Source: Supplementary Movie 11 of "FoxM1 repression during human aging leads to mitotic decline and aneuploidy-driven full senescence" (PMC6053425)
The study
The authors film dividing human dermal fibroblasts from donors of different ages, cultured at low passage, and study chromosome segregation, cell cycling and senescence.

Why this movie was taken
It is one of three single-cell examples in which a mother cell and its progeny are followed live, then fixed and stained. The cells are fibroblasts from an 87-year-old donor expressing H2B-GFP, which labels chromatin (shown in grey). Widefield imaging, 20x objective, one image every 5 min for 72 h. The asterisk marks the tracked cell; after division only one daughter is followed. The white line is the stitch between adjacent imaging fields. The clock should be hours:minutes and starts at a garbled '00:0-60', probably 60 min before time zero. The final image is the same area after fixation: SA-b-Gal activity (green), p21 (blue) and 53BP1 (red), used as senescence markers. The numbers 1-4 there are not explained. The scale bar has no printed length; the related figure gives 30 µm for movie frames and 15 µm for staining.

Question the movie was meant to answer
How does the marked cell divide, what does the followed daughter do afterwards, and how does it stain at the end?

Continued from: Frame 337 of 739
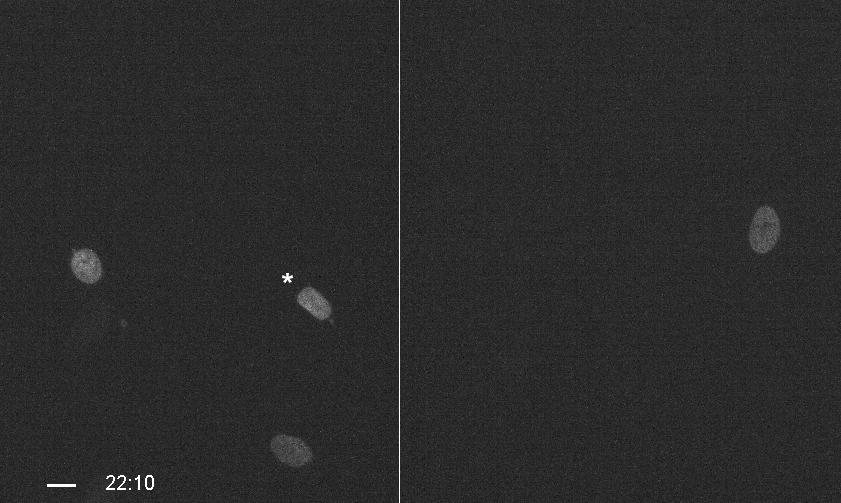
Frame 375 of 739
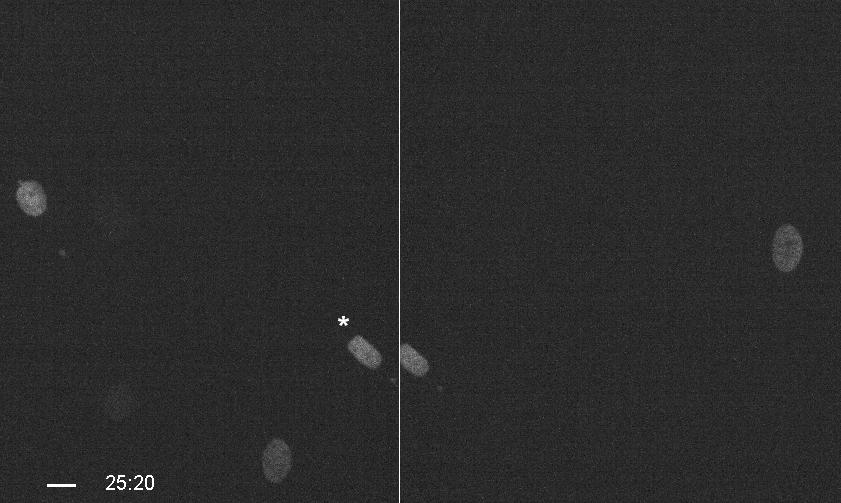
The followed daughter keeps migrating the same way, but in stop-and-go steps. Its nucleus nearly halts from about 23:00 to 24:10 while its micronucleus edges ahead, then resumes, covering a little over one and a half nuclear lengths overall. The opening gap supports a protrusion extending first and actomyosin contraction hauling the nucleus after it. The pair of elongated nuclei now flanking the stitch is this one cell imaged twice, not a division.

The sister migrates the opposite way until about 24:10, then stalls. One micronucleus stays against the front of its nucleus; the other trails, closing in by about a quarter before lagging again, probably as the cell's rear contracts and relaxes. The very faint fibroblast follows it partway, so either contact repulsion or shared guidance could be at work. A second faint nucleus enters from below.

The far neighbour shifts about half a nuclear length in the followed cell's direction, so drift may contribute. Neither daughter's nucleus enlarges or condenses by 25 h, but slow G1, S phase and arrest remain indistinguishable.

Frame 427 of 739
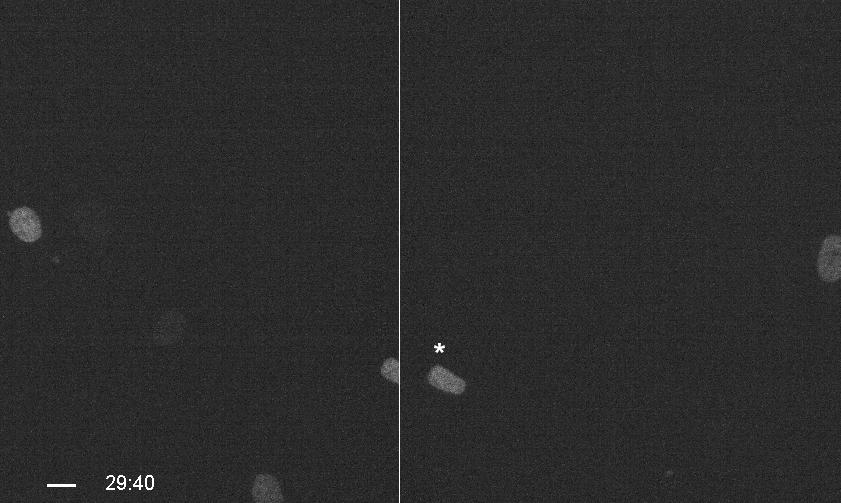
The followed daughter's micronucleus runs far ahead while its nucleus nearly stalls. The nucleus advances about one length, mostly by 27:30, whereas the small body covers more than five, fairly steadily with a quicker stretch from 28:00 to 29:00, then slows. The gap grows from about one nuclear length to more than five. The nucleus turns so that its long axis keeps pointing at the body, suggesting they remain mechanically connected through a long, thin protrusion. Advance over hours suits slow leading-edge extension better than sustained microtubule-motor transport, but with cell edges unlabelled, the body could instead be in a shed cytoplasmic fragment or another cell.

The two nuclei flanking the stitch remain one cell imaged twice.

The sister's nucleus drifts back toward its trailing micronucleus, closing that gap by about a quarter; its other one stays at the nuclear edge, and a very faint fibroblast edges nearer. Neighbours shift in different directions, so shared drift explains little. Nearly 29 h after anaphase, neither daughter shows mitotic condensation. In the same study, a daughter of another 87-year-donor cell divided again 21 h 50 min after its mother's NEB, so these two are at least slower; arrest is not yet distinguishable.

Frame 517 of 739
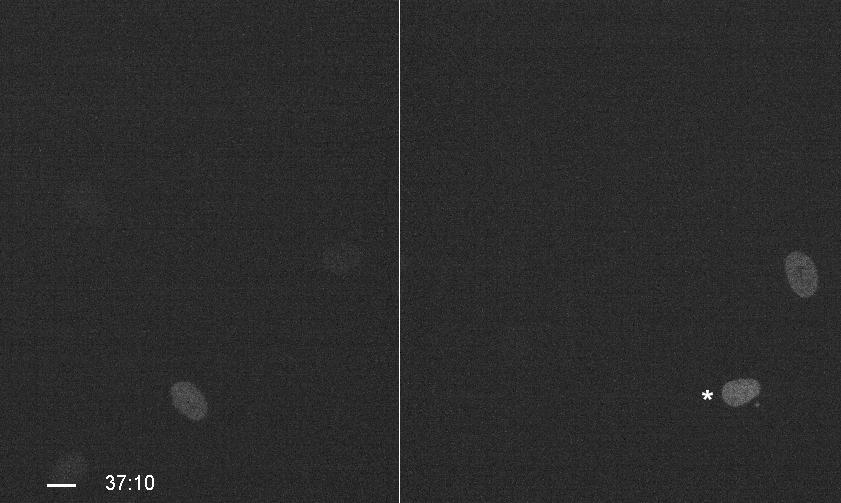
The followed daughter's nucleus catches up with its micronucleus, which strongly supports both lying in one long cell and makes my shed-fragment alternative unlikely. Until 32:10 the gap closes from both ends: the nucleus advances while the small body slips back more than one nuclear length, probably as an overstretched protrusion partly retracts. Between 33:30 and 34:40 the nucleus surges more than four nuclear lengths, about five times its earlier rate, and meets the body, which also moves forward. That speed suits release of the rear adhesions and actomyosin hauling of the nucleus.

After about 36:10 the nucleus turns back nearly one and a half lengths near the far neighbour and is rounder, as if traction has eased; contact repulsion is possible. The neighbour barely shifts, so drift explains little.

The sister also turns and speeds up. From about 31 h its nucleus travels some seven nuclear lengths, with one micronucleus at its rear and the other ahead, and migrates out of the field by 34:30 still undivided; its later fate is unknown. At 37 h the followed daughter remains in interphase, with no condensation or second division; slow cycling and arrest still look alike.

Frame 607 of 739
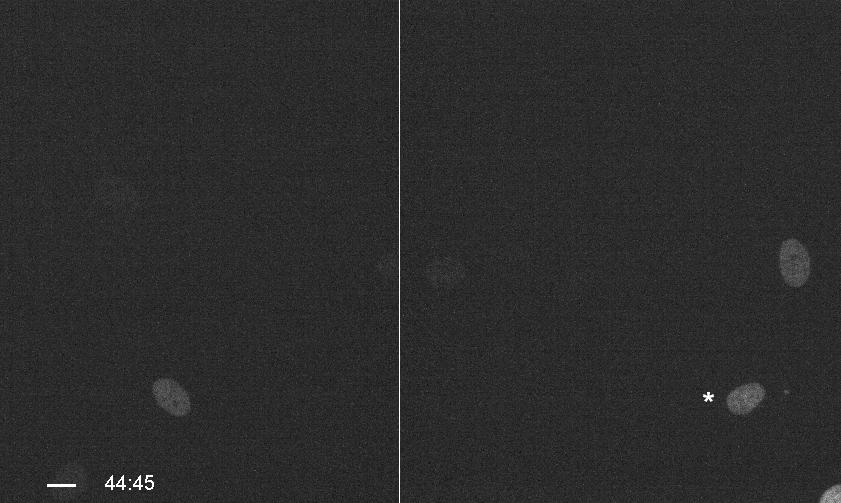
The followed daughter retreats, reverses polarity again and ends almost where it began. By 38:30 its nucleus has backed about two nuclear lengths away from the far neighbour, which barely moves, so drift is not the cause. This continues the retreat noted earlier, and either contact repulsion or rear retraction could explain it, but the later return argues against any lasting repulsion.

From 39:40 the micronucleus leads the way back. It draws more than one nuclear length ahead by 42:10 before the nucleus partly closes the gap and both advance together, supporting the cycle of protrusion followed by nuclear hauling.

The micronucleus persists as a single dot, with no visible reincorporation or loss. A bright nucleus enters at the edge from about 42:40; its identity is unknown.

Nearly 44 h after anaphase, the followed nucleus shows no condensation, division or clear enlargement. That is already about twice the 21 h 50 min interval between divisions of a cycling daughter filmed from an 87-year-old donor in this study. This makes arrest more plausible, but slow cycling or imaging stress remain possible and H2B-GFP cannot reveal p53–p21 activity.

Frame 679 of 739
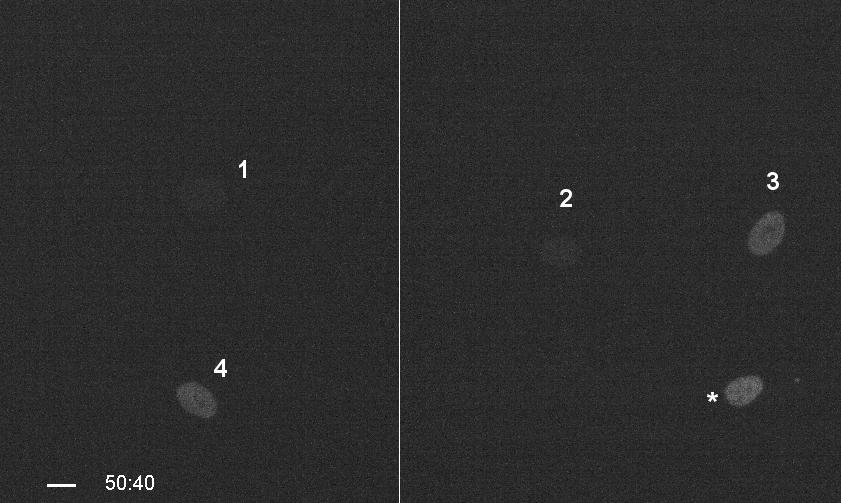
The followed daughter has largely stopped travelling. By 46:45 its nucleus backs up about two-thirds of a length while turning more upright. It holds there, then returns to its starting place and tilt after 48:45. The micronucleus makes the same excursion, but goes further on the return, so the gap widens by about a third. This suits the whole cell shifting, then a new protrusion carrying the micronucleus ahead of the nucleus.

Fibroblasts 1 and 2, both low expressers, migrate about two and three nuclear lengths, and 3 and 4 cover less than one. Migration thus continues around the followed cell, so its slowing is not field-wide.

Nearly 50 h after anaphase it remains one interphase nucleus with a persistent micronucleus, with no second division. Prolonged arrest is a reasonable candidate, but slow cycling is not excluded. The numbers probably tag neighbours as landmarks for finding it in the fixed, stained image, where p21, 53BP1 and SA-β-Gal will test this.

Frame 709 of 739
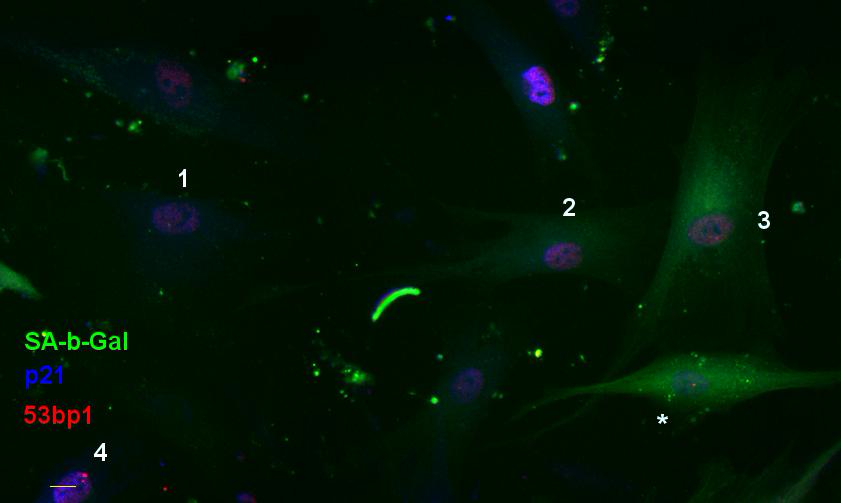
The followed daughter ends as a single-nucleus fibroblast with strong SA-β-Gal but little other sign of senescence. After fixation its cytoplasm gives the strongest diffuse SA-β-Gal signal of the numbered cells, as expected if its lysosomes have expanded. Because this signal fills the cytoplasm, residual H2B-GFP cannot explain it. The granules around the nucleus shine in all three stains, so they may be autofluorescent; lipofuscin, which accumulates in senescent human fibroblasts, is one candidate [PMC5418201].

Nuclear p21 is detectable but no higher than in fibroblasts 1 and 3, less than half that in 4, and about a quarter of that in an unnumbered fibroblast above. Nuclear 53BP1 is the lowest of the numbered cells. One small dot over the nucleus also brightens in all three stains, unlike 4's bright 53BP1 spot, so it is not a secure damage focus.

Missegregation and p53–p21 arrest could fit if p21 had declined after an early peak, but one endpoint cannot show it. In the companion film, a daughter from a mitosis without apparent missegregation also stays undivided and has SA-β-Gal signal, so donor age or culture stress may suffice.

The long, two-ended cell body supports the protrusion model. The micronucleus cannot be identified without a DNA stain. Cells 1–4 roughly keep their arrangement, confirming them as landmarks.

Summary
A fibroblast divides by condensing its chromosomes, aligning them on a spindle and separating sister chromatids; chromatin left outside the main nuclei can form micronuclei. Here the 87-year-old donor's cell, reported through H2B-GFP, kept an interphase nucleus until it condensed and reached nuclear envelope breakdown at 0 min. Anaphase was marked at 45 min. By 95 min both daughters were rebuilding nuclei, and by 2 h 15 min at least three small chromatin bodies lay outside them: one with the followed daughter and two with its sister.

The daughters then migrated in steps and reversals, probably by protrusion followed by actomyosin hauling of the nucleus. The followed cell's micronucleus came free by 8 h 25 min, trailed, later led by more than five nuclear lengths near 29 h, and was rejoined by 34 h 40 min. The sister, still undivided, had just migrated out of the field. To about 50 h, the followed nucleus neither condensed nor divided. After fixation, its spread cytoplasm carried strong SA-β-Gal signal, but nuclear p21 was no higher than in several neighbours and 53BP1 was low.

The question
The movie answers this partly. The marked cell completes a bipolar division, with anaphase 45 min after NEB (frames 13–67). Two companion cells from an 87-year-old donor take 30 min and one neonatal cell 21 min, so mitosis may have been prolonged, though 45 min is below the 60–90 min that triggers arrest in RPE1 cells [PMC11821534]. Segregation was probably faulty: a micronucleus-like body is marked beside the followed daughter (frame 73) and persists, at times touching the nucleus and at times far from it (frames 99–679). That daughter migrates and stays in interphase for nearly 50 h after anaphase, more than twice the 21 h 50 min in which a cycling daughter in a companion film divided again. It ends SA-β-Gal-positive, with weak p21, low 53BP1 and no secure 53BP1 focus (frame 709).

This fits a senescence-like arrest but does not prove one, because slow cycling is not excluded and p21 is not raised above its neighbours. Nor does it show that missegregation, or donor age, was the cause: a companion daughter without apparent missegregation also stayed undivided and had SA-β-Gal signal.

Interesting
1. Both daughters carried extra chromatin bodies, although no laggard was resolved at anaphase. Several chromosomes or fragments may have missegregated in one division. I am fairly sure of the bodies, but not of their content. Confocal imaging with centromere and lamin labels, then chromosome FISH, would test this.

2. The micronucleus and nucleus separated widely, then reunited. The micronucleus may ride in the cytoplasm of a long protrusion, uncoupled from the forces hauling the nucleus. I am confident of the motion and moderately sure of the explanation. Membrane and microtubule labels, with myosin II or dynein inhibition and SUN/KASH disruption, would separate flow, transport and tethering.

3. The followed cell had the strongest SA-β-Gal of the numbered cells, yet its p21 only matched two of them and was about a quarter of that in an unnumbered fibroblast. The p21 may have peaked early and declined, or p16 may hold the arrest; high SA-β-Gal could also reflect lysosomal stress. The contrast is clear, but its meaning is uncertain. A live p21 reporter with a CDK2-activity sensor, then p16 and EdU staining, would test this.

